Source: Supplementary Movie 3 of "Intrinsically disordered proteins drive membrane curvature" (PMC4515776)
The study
The authors ask how proteins bound to a membrane surface, including structured and intrinsically disordered domains of the endocytic adaptors Epsin1 and AP180, affect that membrane. They use purified proteins on artificial membranes, and separate experiments in cultured cells. In one part they measure protein mobility on flat membranes by fluorescence correlation spectroscopy.

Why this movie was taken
It is a check of the flat membrane system used for those mobility measurements. There are no cells. A planar supported lipid bilayer on a glass coverslip contains 5 mol% DOGS-Ni-NTA, a lipid that binds histidine tags. His-tagged GFP (5 nM) is the only labelled component (green). Single panel, spinning disc confocal, 30 ms exposure per image; 20 frames, played at 5 frames per second. The real interval between frames is not stated. The red bar printed in the frames is 10 µm.

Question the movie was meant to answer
How does the his-tagged GFP signal on the bilayer behave from frame to frame?

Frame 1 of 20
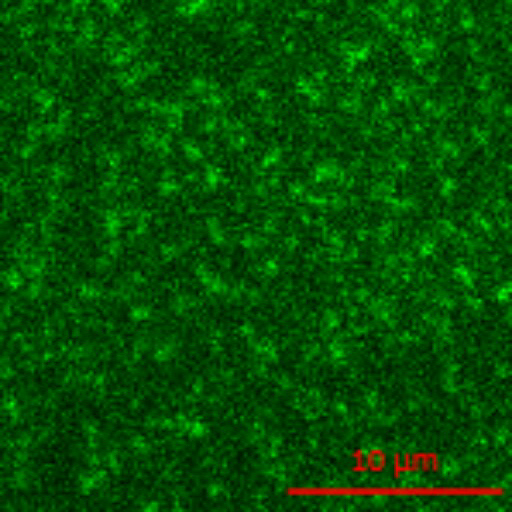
His-tagged GFP is tethered here to a fluid sheet of lipid, with no cell behind it. The bilayer lies on glass, separated from it by a thin water layer, and the histidine tag grips nickel chelated by the DOGS-Ni-NTA headgroups. GFP does not insert into the membrane, so its anchoring lipids should carry it sideways, though not necessarily at the speed of a free lipid. On free-standing vesicles with 5 mol% of a similar nickel lipid, His6-tagged GFP moved at about 1.9 µm²/s and a lipid dye at nearly 10 (PMC4625048). A lipid dye in a glass-supported bilayer moved at about 2–3 µm²/s (PMC4704007), so here GFP probably covers a few tenths of a micrometre during a 30 ms exposure. Fluorescence correlation spectroscopy relies on this movement, because molecules stuck to glass, defects or aggregates would bleach and distort the measurement. The movie therefore tests whether the bound protein is mobile.

At this moment GFP is spread across the whole bilayer as many faint spots over a dim haze, with no large bare gaps or dense patches, which argues against gross tears or large-scale clustering. The spots probably represent one or a few GFPs each, and some irregular or elongated ones could be molecules that moved during the exposure, though neighbours overlapping or camera noise would look similar. Unbound GFP diffuses too fast to form spots and may add to the haze. One frame cannot separate mobile from stuck protein; spots that persist in place would reveal the latter.

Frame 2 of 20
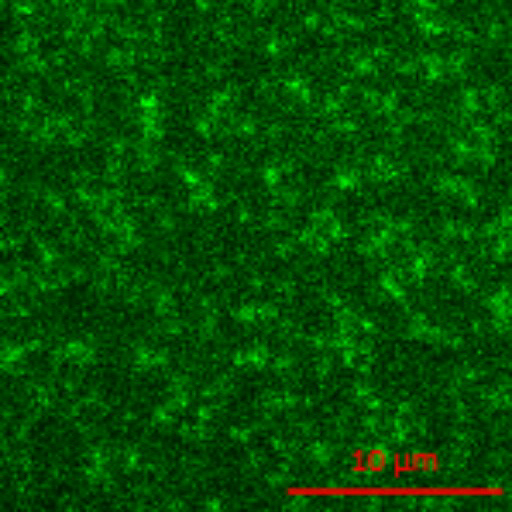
The tethered GFP has redistributed across the bilayer within one frame, as expected if its lipid anchors diffuse sideways and carry the protein with them. Most of the brighter spots from the first frame have no counterpart at the same position, and new ones have appeared where the membrane was dim. Most do have some spot within about 1 µm of their old positions, but at this density a random position would have one nearly as often. These could be the same molecules after a short step, yet spots are so crowded that their identities cannot be matched.

Only a small minority of bright spots keep a counterpart within about 0.3 µm, which weakens the idea that much of the GFP is stuck to glass or to defects, though a dim immobile fraction could hide in the haze. Overall signal and coverage look similar, so GFP is changing places without obvious net loss. GFP blinking, exchange with protein in solution and camera noise could also contribute to the turnover. With the interval unknown, these displacements give no diffusion coefficient.

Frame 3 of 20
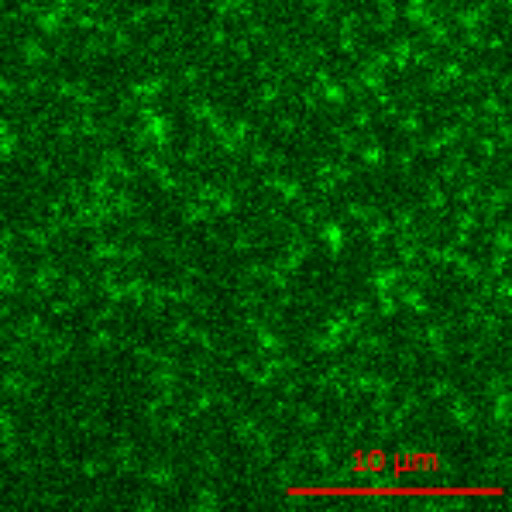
The bound GFP has rearranged again, so the turnover continues for a second interval, as expected of protein carried by fluid lipid. Most bright spots have changed place: one isolated bright spot is gone, and the brightest one now sits about 2.5 µm away, where a looser group of dimmer spots lay before. A single molecule could have moved that far only if the unknown interval is long enough, so it may equally be several GFPs from that group crowding together by chance. Such local fluctuations in molecule number are what correlation spectroscopy analyses; an aggregate should instead stay bright as it moves.

A few places stay bright in both frames, but the spots there have shifted or changed shape. With spots this dense, chance overlap could explain that as easily as slowed or briefly trapped protein. Overall signal and coverage remain similar, with no sign of growing clusters or bare membrane.

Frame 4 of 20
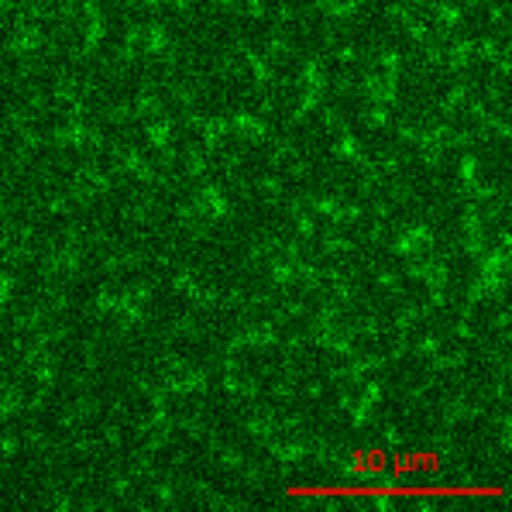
The tethered GFP keeps reshuffling, and the brightest spot of the previous frame now argues against a stable aggregate. Its site is dim, and the nearest spots, about 1.5 µm away, are weaker. A chance crowd of independently diffusing molecules would disperse like this, whereas an aggregate should stay compact and bright. A fast-moving aggregate could still have travelled farther, since new bright spots have appeared several micrometres away in membrane that was dim.

Not everything has turned over: two patches still have signal within about half a micrometre of their old positions, one of them clearly dimmer and both changed in shape. They could be slowed GFP, or new molecules arriving where others left. Only repeated brightness at the same site would favour trapping. Elsewhere GFP has gathered into a loose patch roughly 2 µm across, close to where a smaller spot lay before, probably a random density fluctuation. Coverage is otherwise similar, with no evident bleaching or bare membrane.

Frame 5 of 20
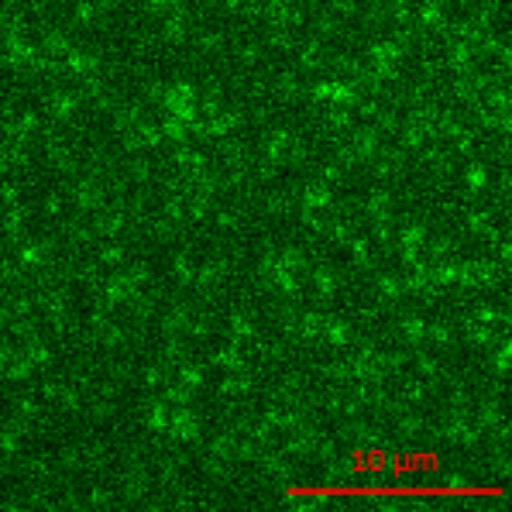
The bilayer keeps mixing its tethered GFP, and the loose patch noted in frame 4 now supports the reading of a random density fluctuation. It has thinned into a dimmer, broken band reaching about 2 µm to one side, as independently diffusing molecules would do; a cohesive cluster should have stayed compact. Meanwhile, GFP has gathered into a new patch over 1 µm across in membrane that was dim, and a bright spot nearby has vanished with no clear match at its site. Crowding and dispersal thus occur together, with no sign of progressive clustering.

A few sites still carry signal: one compact bright spot has a counterpart about 0.6 µm away, and a patch near it remains in almost the same place but is dimmer and reshaped. The first could be one molecule or group after a short step, the second briefly slowed GFP, but at this density replacement by neighbours is equally possible. Overall coverage and brightness hold, so bleaching or net unbinding is not evident.

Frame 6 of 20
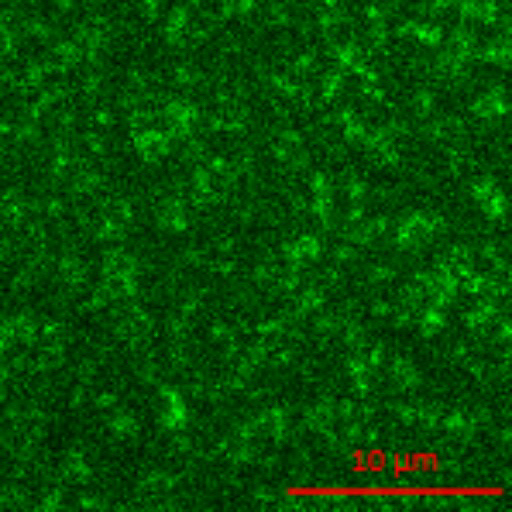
The bilayer's tethered GFP keeps spreading and regrouping, and the patch that gathered in frame 5 is now relaxing. It has dimmed, and signal has strengthened about 2 µm to one side, leaving a broader, two-part distribution. That fits molecules diffusing independently out of a chance crowd, although newcomers may supply part of the second group. Two compact bright spots have disappeared from their sites, while another has given way to an elongated, two-lobed group about 1 µm away, which a rigid aggregate would not readily produce.

The rearrangement is not complete: several micrometre-scale regions remain bright, but as arcs or streaks instead of their earlier shapes. This partial memory suggests that the unknown interval is probably not much longer than the time GFP needs to diffuse across such a region. One modest, compact spot away from these crowds has also stayed within about 0.25 µm in every frame since frame 2, so it may be stuck or slowed GFP. Refilling by neighbours can still mimic five frames of persistence. Coverage remains similar overall, without evident bleaching or progressive clustering.

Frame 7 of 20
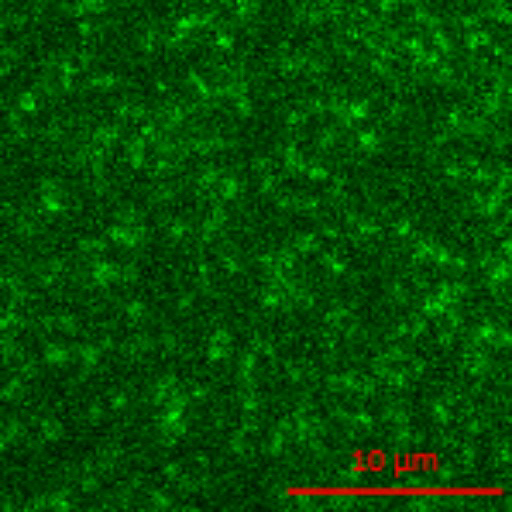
The fluid bilayer continues to disperse its tethered GFP, and the two-part group from frame 6 has now largely dissolved: only weak, scattered signal remains across its former area. A curved band of GFP elsewhere has also broken up, leaving a small spot near one end and a looser row beginning about 1 µm away. Loss of cohesion at both sites again favours independently moving molecules over bound clusters. Compact spots have meanwhile appeared in membrane that was dim, so local crowding is still being renewed.

Two sites deserve watching as possible traps. The compact spot that has held its place since frame 2 is still there, within about 0.1 µm, and roughly twice as bright, perhaps because another GFP has joined or is passing over it. The bright streak of frame 6 also keeps a bright core within roughly half a micrometre, although it is shorter and surrounded by hazier signal. Its change in shape fits partial spreading or replacement by neighbours as well as a defect, and one interval cannot decide. Overall coverage remains similar; mean signal is only about 2% below the first frame.

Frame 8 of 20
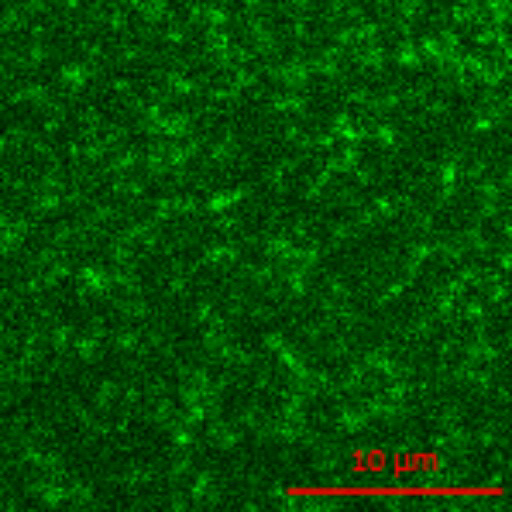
The streak core flagged in frame 7 has not held its GFP, which weakens the case for a defect there. Its site is now dim, and the nearest compact spot lies about 1 µm away, within a looser trail of signal. The tethered protein probably diffused away, perhaps partly into that spot, though blinking or replacement could look the same. The other candidate behaves differently: its compact spot has dimmed again but remains within about 0.2 µm, now for the seventh frame running. GFP held by a small defect or by glass becomes a more likely reading there.

Elsewhere GFP has gathered into a streak about 2 µm long where the bilayer was dim. One lipid-anchored molecule would be unlikely to travel that far in 30 ms, so the streak is probably several GFPs aligned by chance rather than a single track. Overall coverage remains similar, so apart from that one spot the bilayer keeps redistributing its bound protein without growing clusters.

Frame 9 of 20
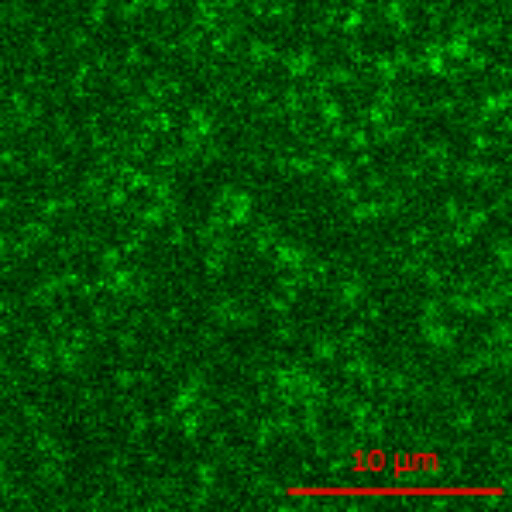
The bilayer keeps dispersing its GFP, and the 2 µm streak of frame 8 bears out its reading as a chance alignment. Its core is now dim, and a broad, weaker haze lies about 1 µm to one side, as expected if several independently tethered molecules spread apart, with newcomers perhaps adding to them. A rigid, line-shaped defect holding GFP should have kept its outline.

Most compact spots behave similarly. One has left its site, with only a fainter, elongated signal about 1.5 µm away, while another has two possible successors, each roughly 1 µm off on different sides. That ambiguity shows why single molecules cannot be tracked here. Shifts in several directions suggest diffusion more than a shared flow or stage drift.

A patch that was bright in frame 8 has broadened and moved about 1 µm, so it offers no firm sign of trapping. The exception is the compact spot that has stayed within about 0.25 µm since frame 2: it is still in place, which supports GFP being held at that one point. Overall coverage remains similar, without lasting clusters.

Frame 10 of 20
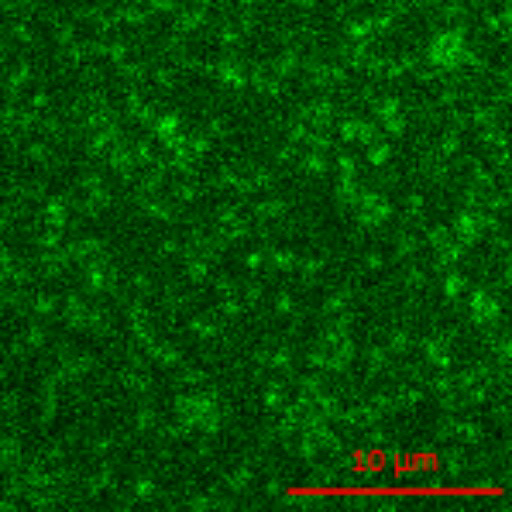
The tethered GFP keeps exchanging neighbours across the bilayer, here by both dispersal and local blending. A patch over 1 µm across in frame 9 has dissolved into faint arcs, and a compact spot now lies about 2.5 µm away, next to membrane that already carried GFP. That spot more likely drew on nearby molecules than came intact from the patch. In two other places, a pair of neighbouring spots has given way to a single broader patch 1.5 to 2 µm across, as expected if molecules from both spread into the space between them. Binding into a cluster should instead have made the signal more compact.

One site remains bright within about 0.3 µm and has strengthened. Trapping is possible, but GFP from an adjacent patch, which dimmed, may simply have moved in. A stronger case is the compact spot held since frame 2, now within about 0.25 µm for nine frames running. Freely diffusing neighbours are unlikely to refill one point so faithfully, so a GFP is probably stuck there. Halfway through the movie, coverage is similar and no aggregates accumulate, but mean signal has slipped by nearly 3%, as mild bleaching or net unbinding could cause.

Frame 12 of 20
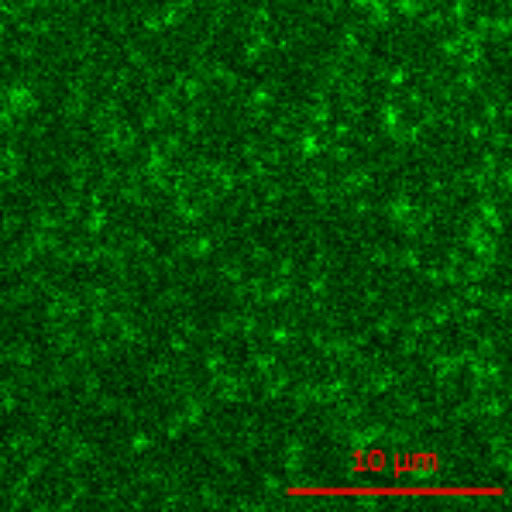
The bilayer keeps turning over its tethered GFP, and it has now lost its one long-held spot. The compact signal that stayed in place from frames 2 to 10 was only faint in frame 11, and its site is now dark. A stuck GFP that bleached would vanish like this, and so would one that came free and rejoined the mobile pool; the frames cannot tell these apart.

Elsewhere two successive intervals help separate molecules that stay from sites that are refilled. A patch over 1 µm across in frame 10 had nearly vanished by frame 11, and a patch now lies about 1.2 µm from its old position, so it probably formed from newly arrived GFP rather than surviving as a clump. Another compact spot stayed bright within about 0.3 µm from frame 10 to 11, but its site is now dim, so any pause there was brief; replacement by a neighbour could look the same. Conversely, a compact spot now lies about half a micrometre from a loose chain of signal in frame 11, probably a chance crowd. Coverage remains similar, while mean signal continues its slow decline.

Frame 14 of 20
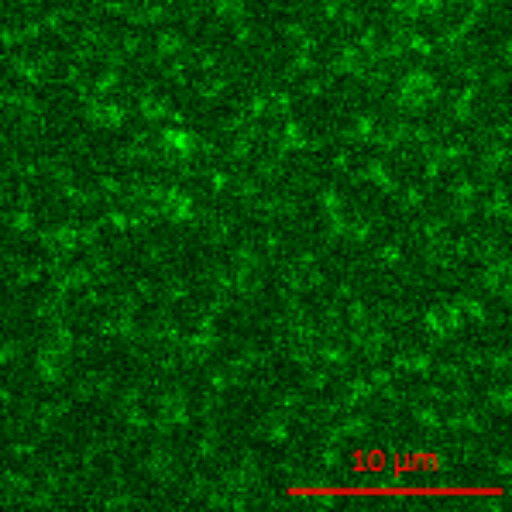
The bilayer goes on mixing its tethered GFP, and this interval shows crowding both dissolving and forming. One bright compact spot stayed within about 0.3 µm through frame 13, but its site is now dim, with the nearest spot about 1 µm away. Any pause there was brief, and replacement by a neighbour could look the same. Another compact spot appeared in weakly lit membrane in frame 13 and has already left its site; possible successors lie over 1 µm away on opposite sides.

Elsewhere a compact group has given way to a dimmer patch about 1.7 µm across, offset by roughly 0.6 µm, as expected if independently moving molecules spread from a chance crowd, perhaps joined by newcomers. The brightest spot now lies where signal was only modest one frame earlier, so it is probably a fresh local crowd, although a mobile aggregate cannot yet be excluded. Coverage remains similar, without bare membrane, but mean signal is now about 4% below the first frame, so slow bleaching or net unbinding is likely.

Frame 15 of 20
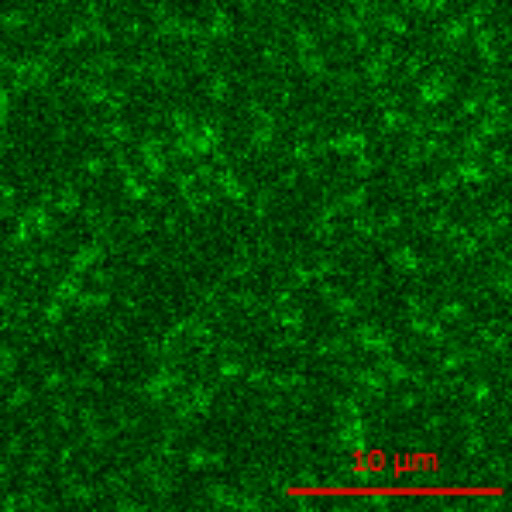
The bilayer is spreading out the crowd that formed the brightest spot in frame 14, which weakens the mobile-aggregate reading left open there. The nearest strong signal is a dimmer, uneven patch nearly 2 µm across, centred about 0.8 µm from the old spot. Independently tethered GFPs would relax this way, perhaps with newcomers mixed in, whereas an aggregate should have stayed compact and bright, and no equally intense spot has appeared elsewhere.

GFP is also gathering at other sites. A round, diffuse patch has given way to a more compact one about 0.7 µm away, probably by chance crowding. A broken band about 3 µm long now lies where there was only weak haze. Like the streak in frame 8, it is too long for one molecule's path in 30 ms, so it is probably several GFPs aligned by chance; a scratch or defect should keep that outline in later frames. Coverage remains similar while mean signal keeps declining by a fraction of a percent per frame.

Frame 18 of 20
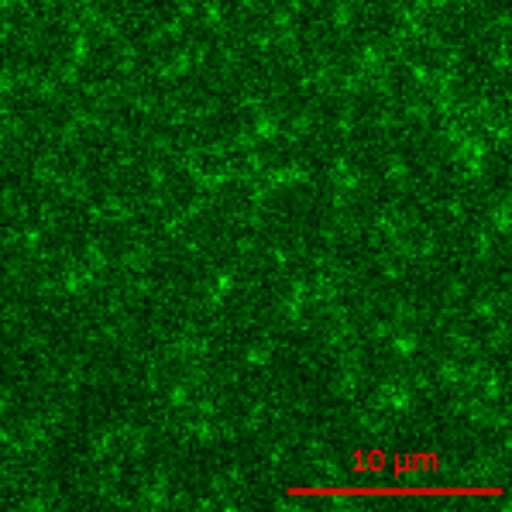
The bilayer has scattered the 3 µm GFP band of frame 15, supporting its reading as a chance alignment. Its long outline has gone, leaving a compact spot and weak haze within the former footprint; a scratch should have kept the band's shape. The nearly 2 µm patch left by frame 14's brightest spot has also dissolved, again as expected of independently tethered molecules.

One site keeps GFP concentrated within about half a micrometre through frames 16, 17 and 18, changing from a curved streak to a compact patch and then a dimmer, two-lobed group. Briefly slowed protein is possible, but this is far shorter than the spot held from frames 2 to 10, and free diffusion at this density would often keep a site lit for three frames. The site was only weakly lit in frame 15, and its changing form suits gradual spreading with replacement by neighbours. It does not establish a fixed defect. Elsewhere turnover continues without accumulating clusters, while mean signal has fallen about 6% since the first frame.

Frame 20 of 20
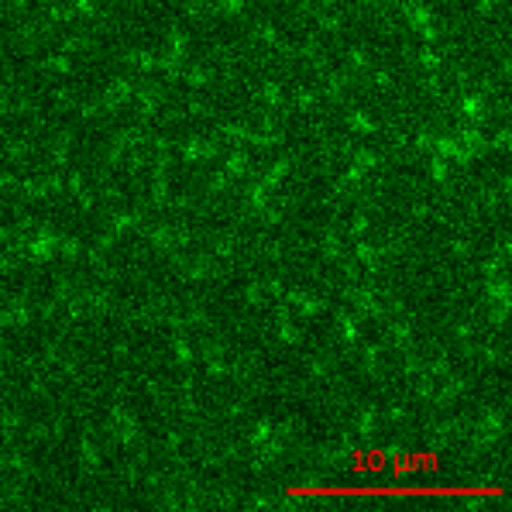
The bilayer carries its tethered GFP through a last round of dispersal and regrouping, and the trapping raised in frame 18 gains no firm support. The two-lobed group there emptied from its site in frame 19, yet a bright spot lies within about 0.3 µm of it again in frame 20, showing how neighbours can refill a site. Another two-lobed group becomes an elongated patch about 0.9 µm away, then a broad, broken one over 2 µm across, as spreading molecules mix with newcomers. One compact spot leaves steadily weaker signal within about half a micrometre, so slowed GFP remains possible. The brightest spot now lies about 0.8 µm from a looser patch in frame 19, probably as a fresh chance crowd.

Across the movie, GFP behaves as mostly mobile, lipid-anchored protein on a continuous bilayer, spreading by roughly 1 µm per interval without accumulating aggregates. One spot held from frames 2 to 10 shows that an occasional molecule can stick. Mean signal ends about 7% below the start, probably through slow bleaching or net unbinding. The system suits mobility measurements, though the unknown interval prevents converting that spread into a diffusion coefficient.

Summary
Histidine-tagged GFP binds nickel-chelating lipids in a bilayer supported on glass. The protein stays outside the membrane, so its lipid anchors carry it sideways. In frame 1, GFP covers the bilayer as crowded faint spots over haze, without large gaps or dense patches. By frame 2 most bright spots have no counterpart in place, and this turnover continues to frame 20. Crowds form and disperse: a patch gathered in frame 5 relaxed in frame 6, a streak in frame 8 dissolved in frame 9, and the brightest spot of frame 14 became a dimmer, broader patch in frame 15. Across the field, brightness patterns spread between frames as diffusion predicts, by roughly 1 µm² mean square per interval and more over two and three intervals, with no shared drift. One compact spot is the exception: it held within about 0.25 µm from frames 2 to 10, then faded in frame 11. Coverage stayed similar and no aggregates accumulated, but mean signal fell steadily by about 7%. Independent diffusion of tethered GFP is the likeliest explanation. Diffusion coefficients cannot be given because the interval is unknown.

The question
The bound GFP signal rearranges in every interval, while coverage holds and brightness declines slightly. Bright spots mostly vanish, shift or reshape, and new ones appear in formerly dim membrane. Frames 1–2 show the turnover, frames 8–9 and 14–15 show crowds dispersing, and comparing frames 1 and 20 shows similar coverage with a different arrangement. The movie answers the question clearly: most visible GFP is not fixed in place. Because the patterns widen while most of their integrated signal survives for at least three intervals, lateral movement explains the turnover better than blinking or exchange with solution, which would erase patterns without widening them. A stuck share of more than a few percent of equally bright molecules would leave a sharp, lasting pattern, and none is seen. Crowding prevents tracking, so a smaller or dimmer immobile fraction could remain.

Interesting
First, one spot stayed in place for nine frames, longer than any site in simulated free diffusion with similar spread and density, and then disappeared within one or two intervals. A GFP stuck at a bilayer defect or on glass, later bleached or released, is likely; faithful refilling is less so. Confidence is moderate, since this is a single site. Shorter persistence, as in frames 16–18, is expected by chance. Sparse labelling with single-molecule tracking, or photobleaching recovery, would measure any slow fraction.

Second, spots vary in brightness, with the strongest in frame 14 dispersing by frame 15. Chance crowding is likely, though transient GFP dimers remain possible. Confidence in crowding is moderate. Comparing monomeric A206K GFP, with photon-counting or brightness analysis, would test this.

Third, mean signal fell by about 7% over the 20 frames, in every part of the field and without visible blurring. Bleaching is probable; net unbinding or falling illumination would look the same, and background light may make the true GFP loss larger. Varying exposure at fixed intervals, washing out free GFP and adding imidazole would separate these. Each tag could also grip more than one nickel lipid: in free-standing vesicles, His6-tagged GFP slowed from 4.4 to 1.9 µm²/s as nickel lipid rose from 2 to 5 mol%, while a lipid dye did not slow (PMC4625048). Varying tag length or nickel-lipid density would test that here.

